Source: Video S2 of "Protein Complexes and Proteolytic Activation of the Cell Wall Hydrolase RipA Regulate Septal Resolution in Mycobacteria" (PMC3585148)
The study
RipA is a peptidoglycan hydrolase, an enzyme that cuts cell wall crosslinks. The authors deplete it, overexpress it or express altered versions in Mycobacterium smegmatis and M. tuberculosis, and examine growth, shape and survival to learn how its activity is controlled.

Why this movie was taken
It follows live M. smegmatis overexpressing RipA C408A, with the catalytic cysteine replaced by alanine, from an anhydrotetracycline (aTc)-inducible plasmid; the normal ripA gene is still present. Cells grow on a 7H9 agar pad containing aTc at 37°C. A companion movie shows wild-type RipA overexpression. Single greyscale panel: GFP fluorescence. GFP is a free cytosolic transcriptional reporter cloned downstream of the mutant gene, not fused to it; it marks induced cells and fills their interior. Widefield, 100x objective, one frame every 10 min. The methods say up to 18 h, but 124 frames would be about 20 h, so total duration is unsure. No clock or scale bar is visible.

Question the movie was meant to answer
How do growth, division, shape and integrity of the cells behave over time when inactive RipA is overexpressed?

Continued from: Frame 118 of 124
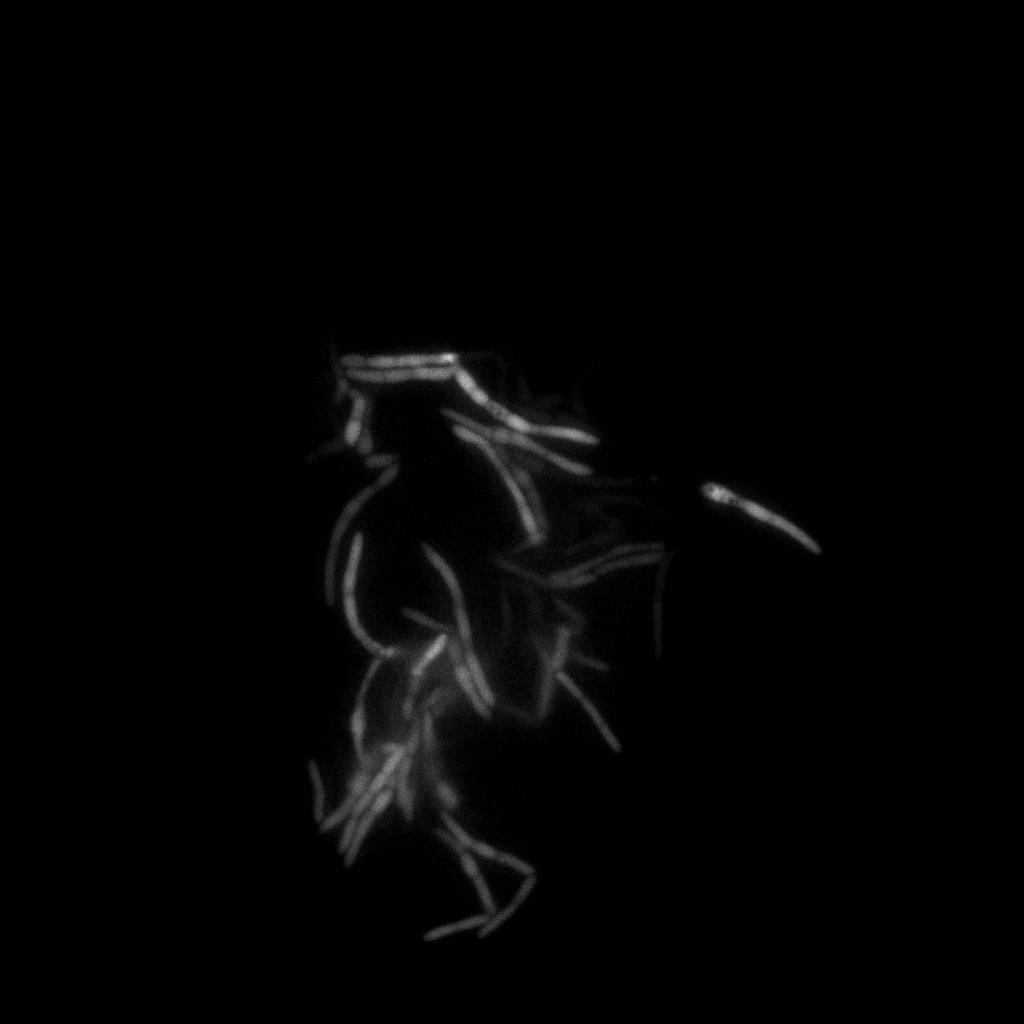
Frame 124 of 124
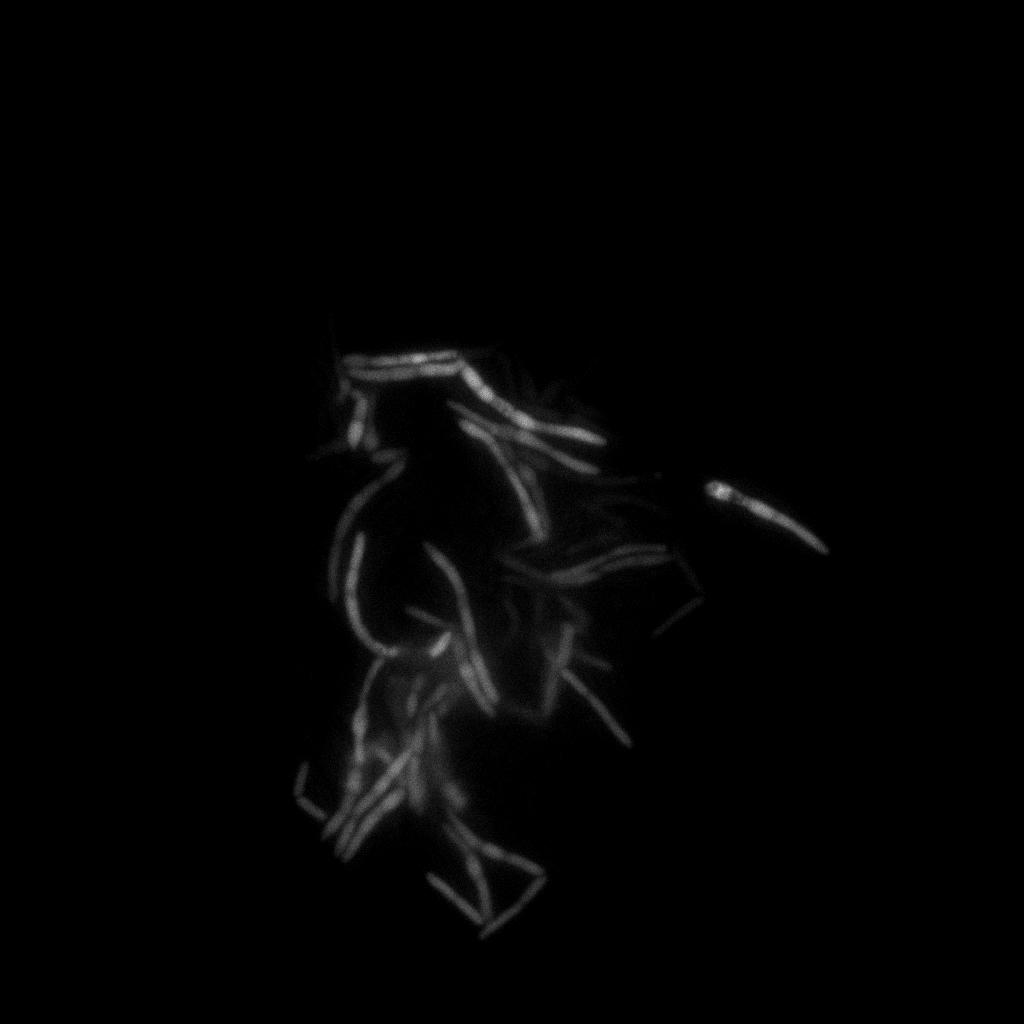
The colony ends the movie still separating, with one more probable local loss of integrity. In the centre, the lower half of the short bright cell drops to roughly its dim neighbour's level within one 10 min step, while its upper half stays bright. A septum had probably sealed the two halves, and the lower one leaked. In the next step a dark gap opens beneath the surviving half, leaving a displaced dim segment.

In that same step, the faint outer arm folds sharply midway. The lower-edge daughter then swings at its existing hinge, and the left outlying cell snaps into a V, each within one step. Mechanical breakage of finished septa therefore continues to the end. The isolated bulb and arm keep their GFP and barely lengthen, so that misshapen cell has not fully lysed.

Overall, catalytically dead RipA permits growth and separation in most cells, with sporadic bulging and lysis. Whether cutting activity makes excess RipA more harmful needs the wild-type movie; native RipA probably supports separation here.

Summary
Mycobacteria extend at their poles and divide by septa. Hydrolases, including native RipA here, probably weaken the septal wall until stress snaps the daughters into a V. At one frame per 10 min, the slender rods of the first frame were still growing and snapping at about 2 h 40 min, and divided repeatedly by 5 h. The isolated chain roughly doubled in length or more by 8 h 40 min, with new tips growing past old hinges. The first probable leakage came near 4 h, when one segment vanished within 10 min, and the next near 6 h 40 min. By about 5 h the brightest cell had become unevenly wide; it dimmed abruptly near 9 h 30 min, and other compartments followed sporadically, including the clubbed cell near 15 h. Total GFP rose until about 14 h 30 min, fell by 12% in one step as two cells vanished, and then drifted down. Neighbours usually kept their GFP, so sealed septa probably confined the damage. The isolated cell's bulb partly deflated near 17 h but never emptied. Snapping continued to about 20 h 30 min, although several bright cells elongated slowly.

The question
The movie answers partly. While inactive RipA is overexpressed, most cells keep a rod shape, grow, divide and separate (frames 17, 31, 81, 118 and 124). Excess protein without the catalytic cysteine therefore does not arrest division or cause general lysis. A minority, mainly strong expressers, bulge or lose GFP (frames 25, 41, 59, 71, 89 and 91), so these cells are not all normal. GFP loss is only indirect evidence of lysis, because defocus and overlap can mimic it. In the wild-type companion movie, many cells round up into spheres several rod widths across within about 3-7 h, a change not seen here, although its surrounding rods also keep spreading. That contrast suggests the severe shape loss needs cutting activity, but the two movies differ in cell density and display, and neither shows RipA levels or an uninduced control, so the sporadic damage here cannot be assigned to the mutant.

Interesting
1. Bulges lie at or near one end and can hold GFP for hours before sudden dimming (first cell, frames 31-57; clubbed cell, 77-90). Locally weakened or misdirected wall could explain this; moderately sure. Image fluorescent D-amino acids and a membrane-impermeant dye with phase contrast, alongside a GFP-only strain. Osmotic support should delay leakage if weak wall is the cause.

2. Joined or adjacent compartments differ sharply in GFP, and the brightest cell elongates about half as fast as the dim isolated chain's arms (about 20% against 40% over frames 1-17). Uneven plasmid dose or induction may set mutant RipA dose, or slow growth may simply concentrate stable GFP. Heterogeneity is clear; cause uncertain. Measure RipA and growth per cell across aTc doses, with GFP alone as control.

3. Damaged cells need not empty. The isolated bulb loses about 40% of its GFP and narrows in one step, then keeps the rest for 3 h 30 min while the cell lengthens by about a tenth (frames 103-124). The first bulging cell keeps roughly a third of its signal for hours and brightens again late (frames 108-124), though focus could contribute. Leaks may reseal, or cytoplasm may retract; low to moderate confidence. Membrane dye, propidium iodide, photobleaching of GFP and electron microscopy would distinguish these.

